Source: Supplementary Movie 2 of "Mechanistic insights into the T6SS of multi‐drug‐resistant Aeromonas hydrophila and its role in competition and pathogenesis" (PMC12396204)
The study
The authors characterise the Type VI secretion system (T6SS, a contractile injection machine) of AH54, a drug-resistant clinical isolate of A. hydrophila, and test its role against other bacteria and amoebae.

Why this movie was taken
It is the wild-type half of a pair; Movie 3 uses the T6SS-deficient mutant ΔvasK. AH54 vipA_sfGFP (predator) was mixed 2:1 with E. coli MG1655 (prey) on an LB agarose pad with propidium iodide at 28°C. Green is the sheath protein VipA fused to sfGFP, marking predators and their T6SS sheaths; prey carry no fluorescent label. Red is propidium iodide, which enters cells with damaged membranes. Grey is transmitted light. One confocal overlay panel, 151 frames. The printed counters run 0 to 150 without units, probably frame numbers. The interval is unsure: the supplement says 2 min, the methods 60 s over 2 h. Scale bar 5 µm.

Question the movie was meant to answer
What happens to predator and prey cells when they share a pad, and do any cells take up the dye, which ones, where and when?

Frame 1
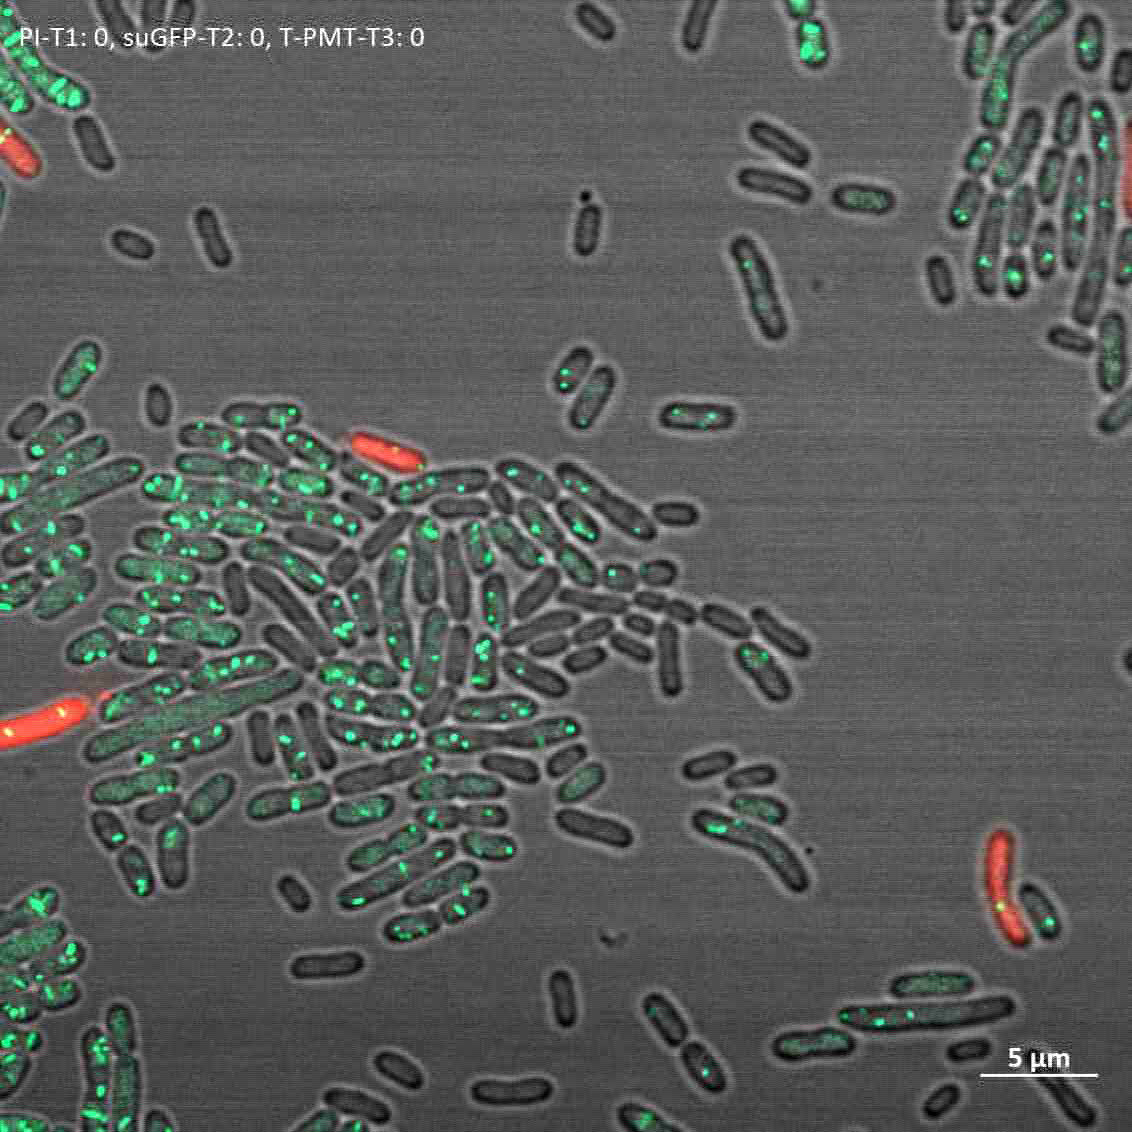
Two bacteria share this pad: *A. hydrophila* predators, whose VipA-sfGFP marks the T6SS sheath, and unlabelled *E. coli* prey. In T6SSs generally, VipA and VipB polymerise into a long sheath around an inner tube, anchored to a membrane complex that includes VasK. The sheath contracts, driving the tube and its toxic effectors into a touching neighbour, and ClpV then recycles the subunits. Because the reach is so short, killing should need contact. Propidium iodide tests for the outcome, entering and binding nucleic acids only once a cell's envelope fails.

The predators are already armed: most hold one to several bright VipA foci or short bars over a diffuse pool of unassembled subunits. A single frame cannot separate extended sheaths from contracted ones or aggregates, so firing is not yet shown. Dark cells, mostly short and probably prey, are wedged among predators in the central cluster, while others lie alone and provide a built-in low-contact comparison. Nearly all exclude the dye. The few permeable cells include several with VipA spots inside, so these are probably predators that died before filming, and they should not be counted as prey kills. The test is whether prey touching predators now become permeable.

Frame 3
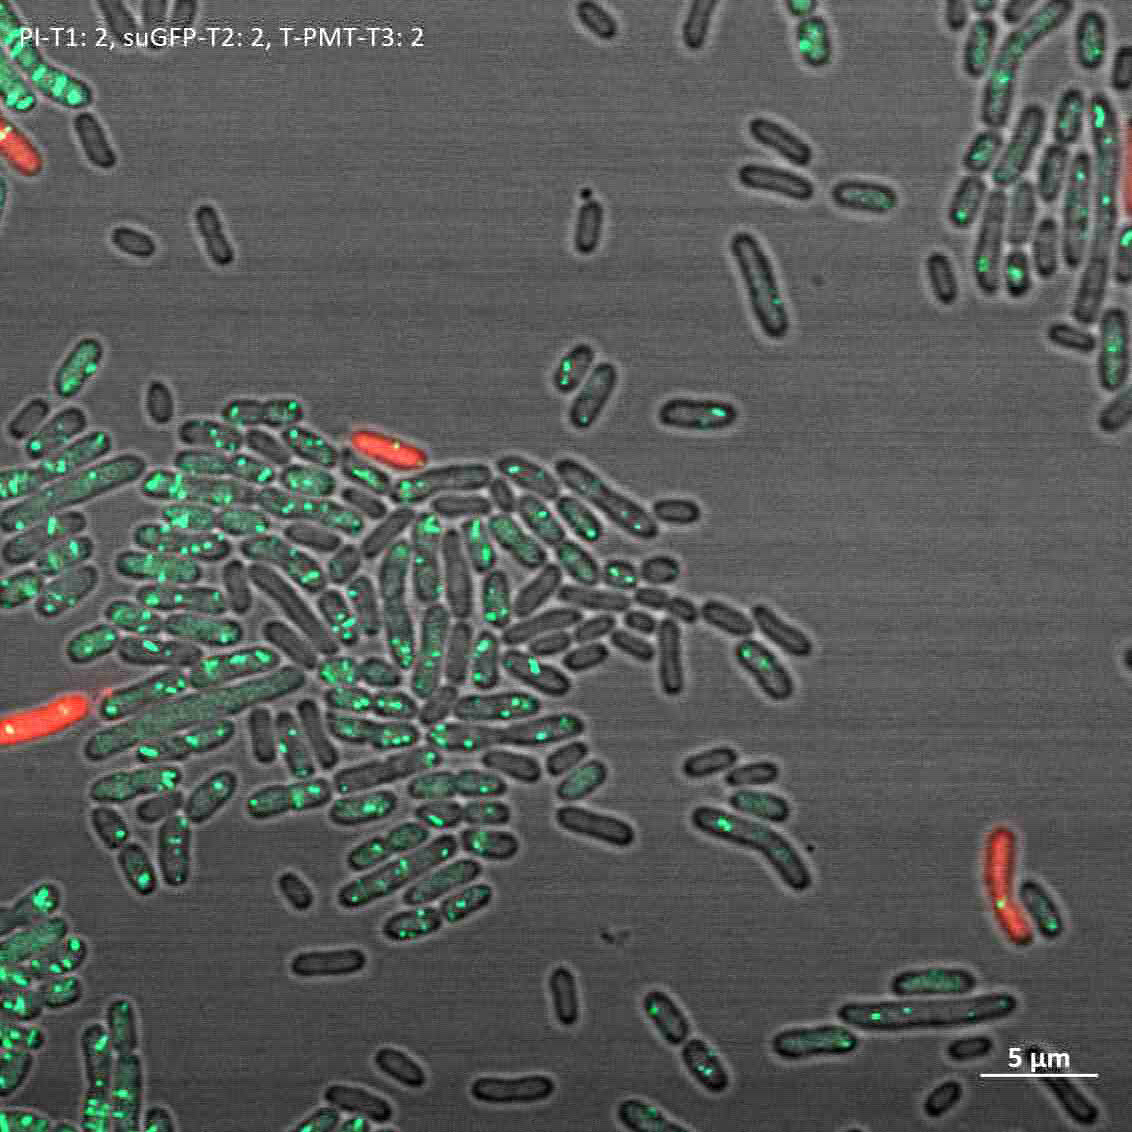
The predators are remodelling their sheaths continuously. Across the three time points, VipA foci in intact *A. hydrophila* appear, vanish or change place within the same cell, whereas the spots inside the permeable cells stay nearly fixed. That contrast suggests an active process, probably assembly, contraction and ClpV-driven recycling, although drifting contracted sheaths could contribute. In *Vibrio cholerae*, contraction takes milliseconds and a whole cycle about a minute or so, so frames this far apart cannot catch individual shots.

Predators lying alone reshuffle their foci too, so sheath assembly here does not require a touching neighbour. One long predator in the cluster stays diffuse, its VipA apparently mostly unassembled.

A correction: at least one cell in the central cluster that looked dark now holds bright VipA bodies, so dark cells cannot all be counted as prey from one frame. No cell has clearly become newly permeable; any hits so far have not yet let in detectable dye.

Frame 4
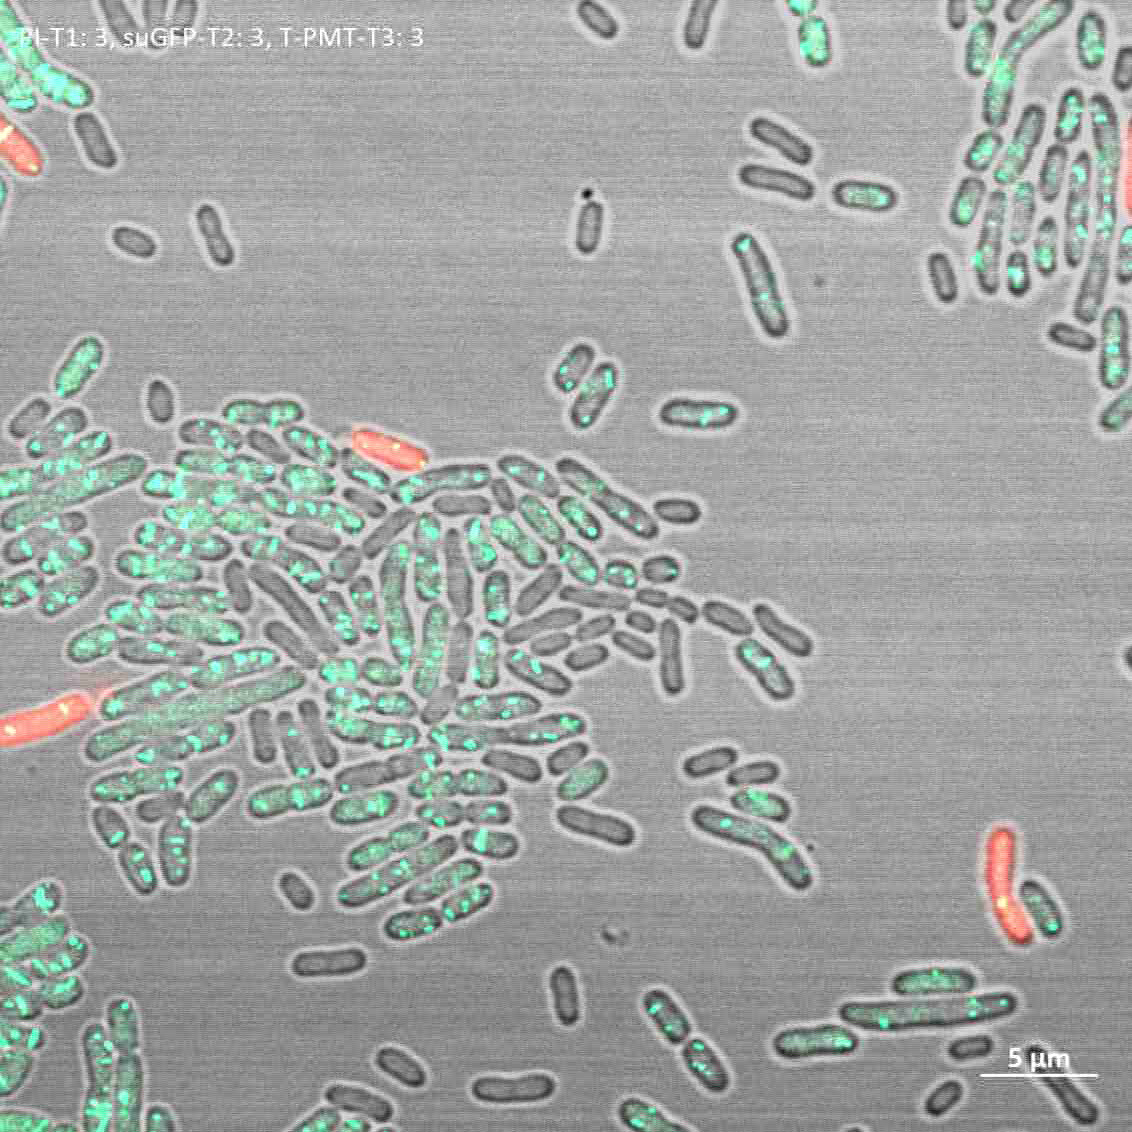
The predators keep turning over their sheaths, and no prey has yet failed. In the trio at the lower edge of the central cluster, one *A. hydrophila* now carries several VipA bars lying across its width, where it had smaller spots before. In *V. cholerae*, extended sheaths often span the cell this way, so these may be loaded machines, though shape alone cannot prove it. In the small pair beyond the cluster, foci have dimmed in one predator and brightened in its neighbour. The overall paleness comes from a brighter transmitted-light layer, not from more VipA or less dye.

The same cells remain permeable, and the dark cells pressed against predators still exclude the dye and keep their outlines. A faint propidium haze persists at the pole of the dead cell left of the cluster, probably leaked nucleic acid, yet the predator beside it stays intact. Sheath activity therefore continues without detectable killing so far.

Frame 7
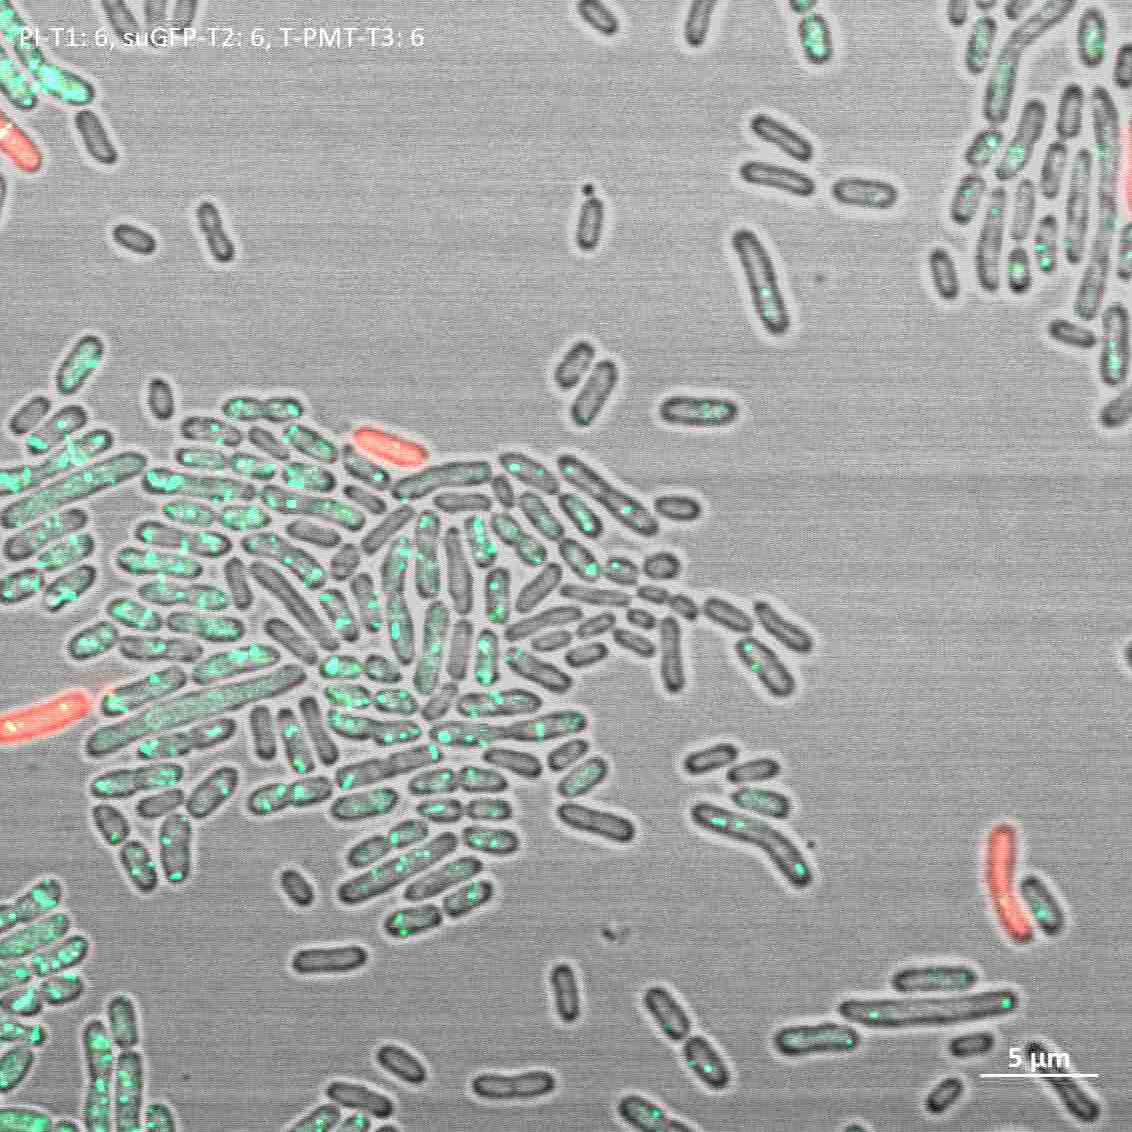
The predators keep taking sheaths apart and rebuilding them, still without making a neighbour permeable. In the trio at the cluster's lower edge, the *A. hydrophila* that carried several crosswise VipA bars lost that arrangement by the next time point, then showed scattered spots, and now has a bright focus near one pole. Such quick replacement fits sheaths contracting and ClpV recycling the subunits, though the firing itself remains unseen. The long diffuse predator still forms few or no foci.

VipA looks dimmer in many predators, including lone ones, but the fixed spots inside permeable cells faded too, so focus or bleaching probably contributes and the loss should not be read simply as discharge.

Tightly packed predators stay dye-free; in other T6SS bacteria, immunity proteins protect kin from each other's effectors. The dark cells wedged among them also exclude the dye and keep their outlines, so any hits have not yet produced detectable envelope failure.

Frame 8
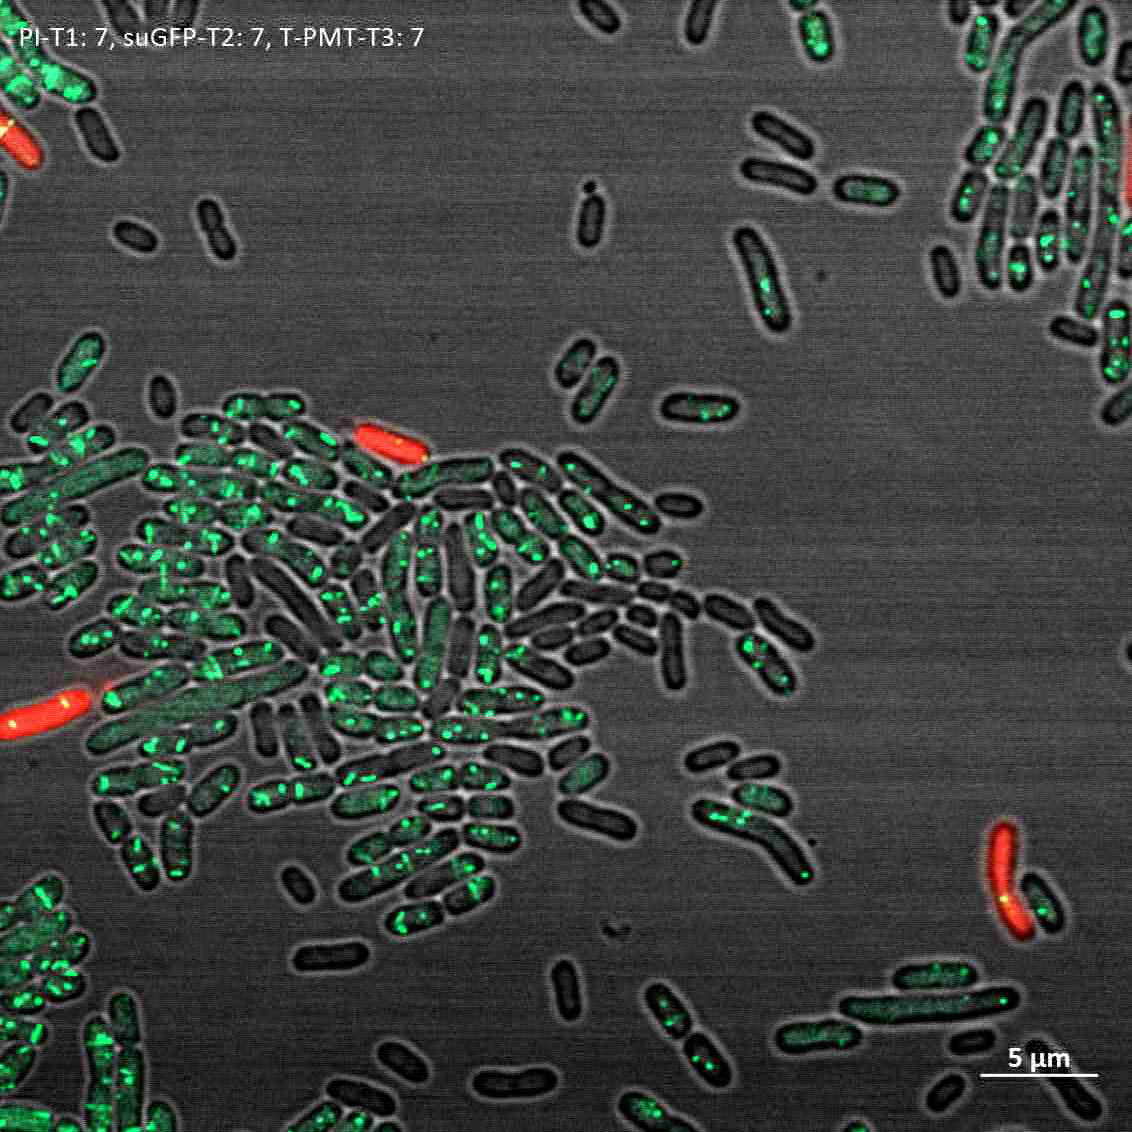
The predators keep rebuilding their sheaths, again without opening any neighbour's envelope. A predator at the lower edge of the right-hand cluster now holds a bright VipA bar across one pole, where it had only faint spots. An upright predator in the middle of the central cluster lost most of its foci and is now largely diffuse, with one focus near its lower pole. Assembly in one cell and disassembly in another over the same interval suggest that each cell runs its own cycle, though whether a shot was fired in between remains unseen.

The long predator in the central cluster stays diffuse, and a second long one at its left edge looks the same, so a few cells may rarely nucleate sheaths.

A correction: the fixed spots in dead cells regained their contrast, so the earlier dimming was not bleaching. It arose while the transmitted-light layer was steady, so a small focus change probably caused it.

The dark cells touching armed predators still exclude propidium iodide and keep their outlines.

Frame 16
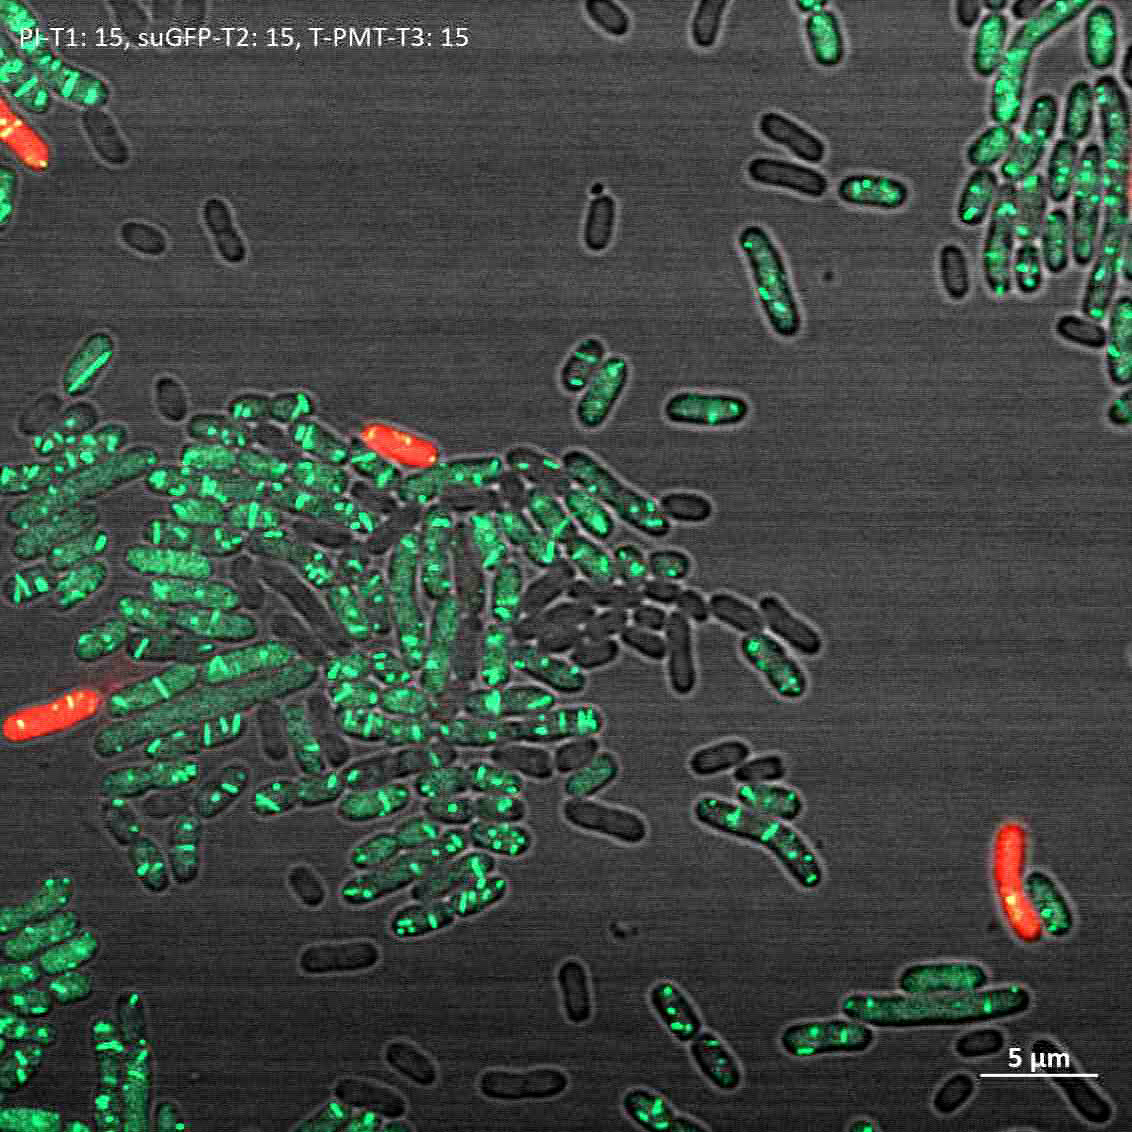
The predators now show their sheaths as long bars rather than mainly dots. In the cell at the lower right of the central cluster, several VipA bars stand side by side across the width, and a lone *A. hydrophila* beyond the upper left carries one running obliquely along much of its body. Such lengths fit extended, probably loaded sheaths, and the lone cell shows that loading needs no touching neighbour. A predator on the cluster's left side went the other way, losing its foci within a few time points and staying evenly bright, probably because its subunits returned to the soluble pool.

Softer cell outlines and bar-like VipA in the dead cells suggest a focus shift, so the increase in bars is partly optical.

Very faint propidium speckles have appeared mid-cluster, where a dark cell is wedged among predators. This may be a first leak, but it is too weak to call a kill. Other dark cells, crowded or isolated, still exclude the dye.

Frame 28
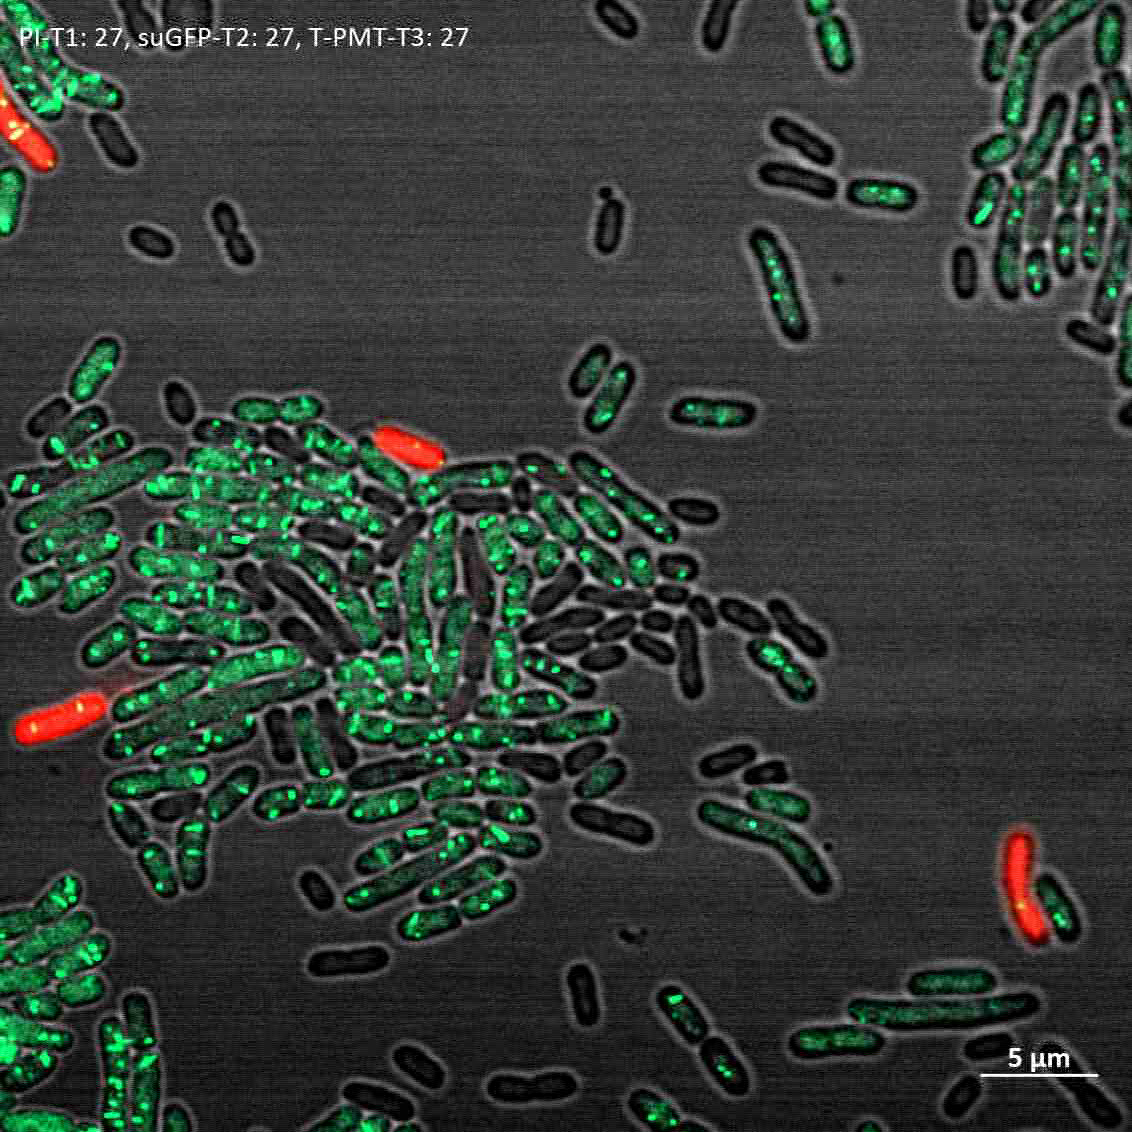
Some prey-like cells are probably being damaged, in two different ways. In the middle of the central cluster, a column of upright dark cells squeezed between armed predators now carries a faint propidium tint that follows their outlines and persists over several time points. These cells keep their shape and stain far more weakly than the dead ones, which fits a slow or partial leak, perhaps from T6SS effectors, though no shot was seen. Outside the cluster, a short dark cell touching a predator has caved in at its free pole and shortened from about 2.3 to 2.0 µm, while the dark cell beside it lengthened. It still excludes the dye, so its cytoplasm is probably shrinking behind a membrane that still holds.

A predator at the central cluster's upper left is also changing: it has lost its diffuse VipA and its bars have nearly stopped moving, although it excludes propidium. It may be running out of energy.

Away from predators, a lone dark cell has deepened its midcell constriction, so it is still dividing. The lone *A. hydrophila* has lost its long oblique VipA bar and is mostly diffuse. A correction: bars became widespread again whenever cell outlines softened, then gave way to dots, so their earlier increase was mainly a focus effect.

